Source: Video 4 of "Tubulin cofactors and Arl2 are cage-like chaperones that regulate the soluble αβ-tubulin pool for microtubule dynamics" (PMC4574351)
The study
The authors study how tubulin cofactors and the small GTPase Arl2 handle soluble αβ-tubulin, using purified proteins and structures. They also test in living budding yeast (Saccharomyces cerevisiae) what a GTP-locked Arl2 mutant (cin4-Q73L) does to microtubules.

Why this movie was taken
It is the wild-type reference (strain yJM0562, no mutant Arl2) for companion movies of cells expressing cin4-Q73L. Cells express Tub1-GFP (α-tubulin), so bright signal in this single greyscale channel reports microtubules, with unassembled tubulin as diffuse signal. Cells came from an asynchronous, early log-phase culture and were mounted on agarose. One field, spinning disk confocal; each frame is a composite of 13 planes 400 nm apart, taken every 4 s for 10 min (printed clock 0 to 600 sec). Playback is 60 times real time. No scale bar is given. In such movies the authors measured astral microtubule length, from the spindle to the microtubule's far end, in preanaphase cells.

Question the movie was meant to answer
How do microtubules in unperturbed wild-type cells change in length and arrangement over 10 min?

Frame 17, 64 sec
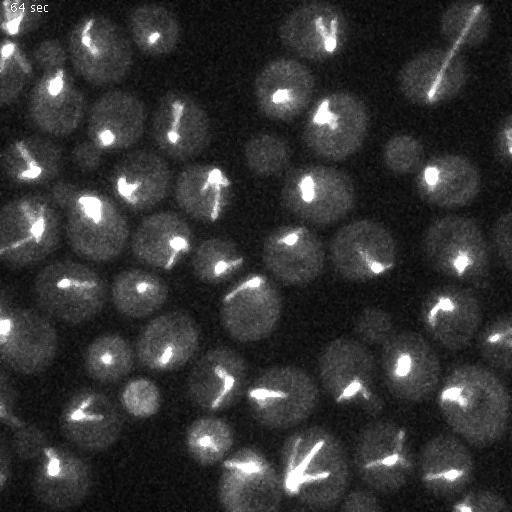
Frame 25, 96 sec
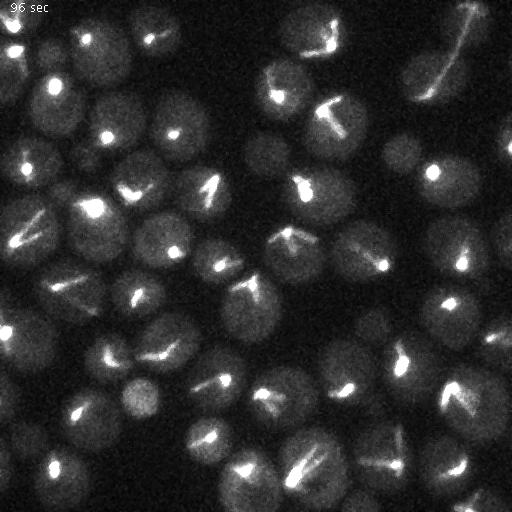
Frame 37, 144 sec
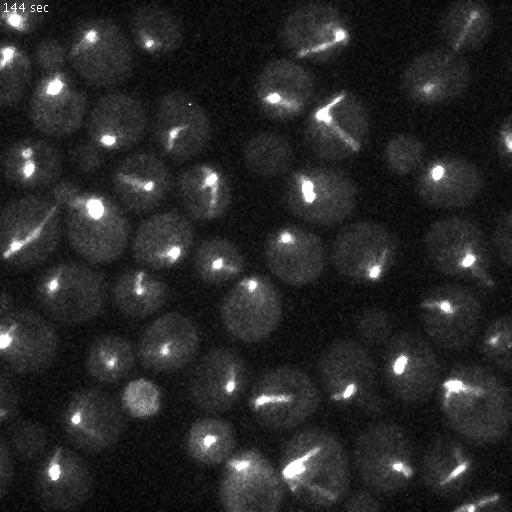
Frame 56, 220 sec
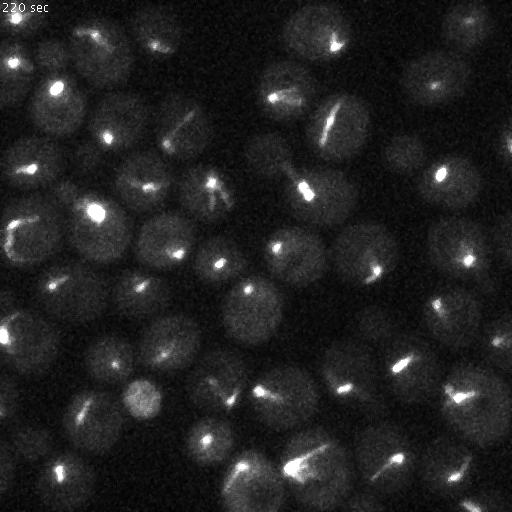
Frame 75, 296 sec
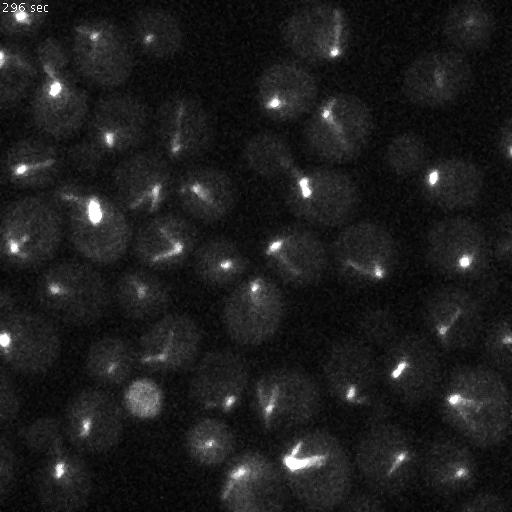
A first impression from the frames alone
Pole bodies jump across the cell along an arm that shortens ahead of them. Seen: at about 60-76, 276-296, 324-348, 408-440, 560-588 and 576-592 sec a pole body travels a third to nearly two thirds of a cell's width. In the clearest cases it moves along its own arm, whose far end stays near the cortex, then trails new arms. Established: cortical dynein and captured shrinking plus ends both move nuclei in budding yeast, mostly described for budded cells aligning the spindle. Inference: cells with no visible bud may relocate their nucleus in bursts by end-on or lateral cortical pulling, perhaps to reset polarity before budding. Arms regrowing behind the pole body could let it be pulled back later. The movement is convincing; the motor and purpose are not shown.

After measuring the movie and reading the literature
Yeast pole bodies dash along shortening microtubule arms
In 7 of 27 tracked yeast cells without a visible bud, the microtubule-organizing pole dashed across a third to nearly two thirds of the cell within about half a minute, in the three clearest of eight dashes along an arm that vanished ahead of it, which fits an already described cortical pulling behaviour.

The decisive tests for cause (plus-end, cortex and nuclear markers, motor mutants, 3D) cannot be run on this movie. What can be tested is the movement and its geometry.

The movement is real. In budding yeast the spindle pole body sits in the nuclear envelope and carries astral microtubules that probe the cortex. Independent tracking of 27 apparently unbudded wild-type cells recovered the reader's events at the stated times, and strips confirmed eight moves in seven cells. The left-edge cell is clearest: from 56 to about 80 s its pole crosses 0.58 of the diameter. Runs measured are straight, at 0.9-1.8 px/s. Outlines shift at most 1.4 px in five moves tested. Several early flags were saturation errors and were dropped.

The geometry is more mixed. Five of eight moves start within 25 degrees of the brightest arm, against 17% of small control moves; three do not. The far end is about steady in three (K first, O, C), retracts in one (E) and cannot be decided in four. Arm signal falls in five and rises in three. Four end near the cortex, four in mid-cell. So 'an arm that shortens ahead of the pole while its far end stays put' is shown cleanly in three of eight. For these, capture of an astral end at the cortex with shortening is the best explanation, at about 65%; sliding is the main rival, because a projection can hide sliding and K loses only 21% of its arm signal. Speed does not decide: pixel size is not given, and a free arm shortens at a similar rate.

One clear move of the same kind appears in the constitutive cin4-Q73L movie and none was confirmed in the two induced movies, where pole mobility is lower. This fits the paper's report of fewer astral microtubules, but each condition is one field and there is no second wild-type movie.

The source paper measures arm length, number and rates; I found no description or plot of pole movement. The mechanism is known: PMC6080947 describes capture-shrinkage with pole movement and summarises Ten Hoopen et al. 2012 as an early pathway moving the pole toward the incipient bud site. I could not open that paper or the classic ones.

The reader's caution about motor and purpose was right; resetting polarity is untested, and no bud appeared in these cells during the movie. What is left is the size and reversibility of the excursions, which Spc42, Tub1 and bud-site markers in dyn1, num1, kip3 and bud6 deletions would settle.

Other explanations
1. Lateral dynein sliding along the cortex (about 20%). For: fast, straight runs; K's small signal loss; F, K second and Z lose none. Against: in O and C arm signal falls by 73% and 46%, and no comparable curled length is seen in K. A z-projection can hide sliding.
2. Pushing by arms growing behind (about 8%). For: trailing arms; Z gains arms; Y and Z miss the brightest arm. Against: O and F begin with a leading arm and little behind.
3. Rolling, drift or focus shift (about 2%). Against: outline shift at most 1.4 px in 5 of 5 moves tested.
4. Tracker switching or saturation: true for several flags before about 60 s, rejected for the eight kept moves by strips.
5. Purpose (polarity or bud-site directed): cannot tell. K's two jumps end at -148 and -139 degrees, but the pole leaves between them; no bud was seen in any of the seven cells in late averages.
Speed does not separate motors: no pixel size is given. With an assumed 0.08 µm/px, jumps are about 4-9 µm/min, above the paper's wild-type disassembly of about 1-4.7, yet one free arm here (R, f17-21) shortens at about 1.1 px/s, like most jumps.

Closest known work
Nearest opened: PMC6080947 (passages; eLife 2018). It defines capture-shrinkage and sliding in budding yeast, shows plus-end capture-shrinkage at the bud tip coupled to SPB movement, and summarises Ten Hoopen et al. 2012 as an early capture-shrinkage pathway (Bud6, Bim1, dynein, Kip3; Num1 not required) moving the SPB toward the incipient bud site. Same: pole drawn by a shrinking, cortex-held astral arm. Differs: the direct data are in budded cells; here cells have no visible bud, no bud-site marker, and some excursions stop mid-cell or reverse. Ten Hoopen was read only through this summary. Left as new: at most the size, mid-cell stops and reversals in unbudded cells, which older unread papers may already describe.
PMC3983083 (passages): rapid mitotic spindle movements on anchor contact. PMC2958848 (passages): pre-anaphase SPB oscillations with GFP-Tub1. PMC6297085 (passages): review of dynein off-loading on Num1.
Not opened: Carminati & Stearns 1997 and Adames & Cooper 2000 (recalled ids not in the open collection); Shaw et al. 1997 is a recalled lead only.

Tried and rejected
First tracking run gave no output and was repeated; a run on the other movies crashed and was repeated. First tip and free-arm length measures were noisy; the smoothed edge test still decides only 4 of 8 moves (3 steady, 1 retracting). Tracks of Video 7 cells 13 and 27 and Video 5 cell 12 were excluded because the hand-set mask missed the pole. Other flags in Videos 5-7 were diffuse or not arm-led. All ten searches were used without finding open full text of the classic unbudded-cell papers.

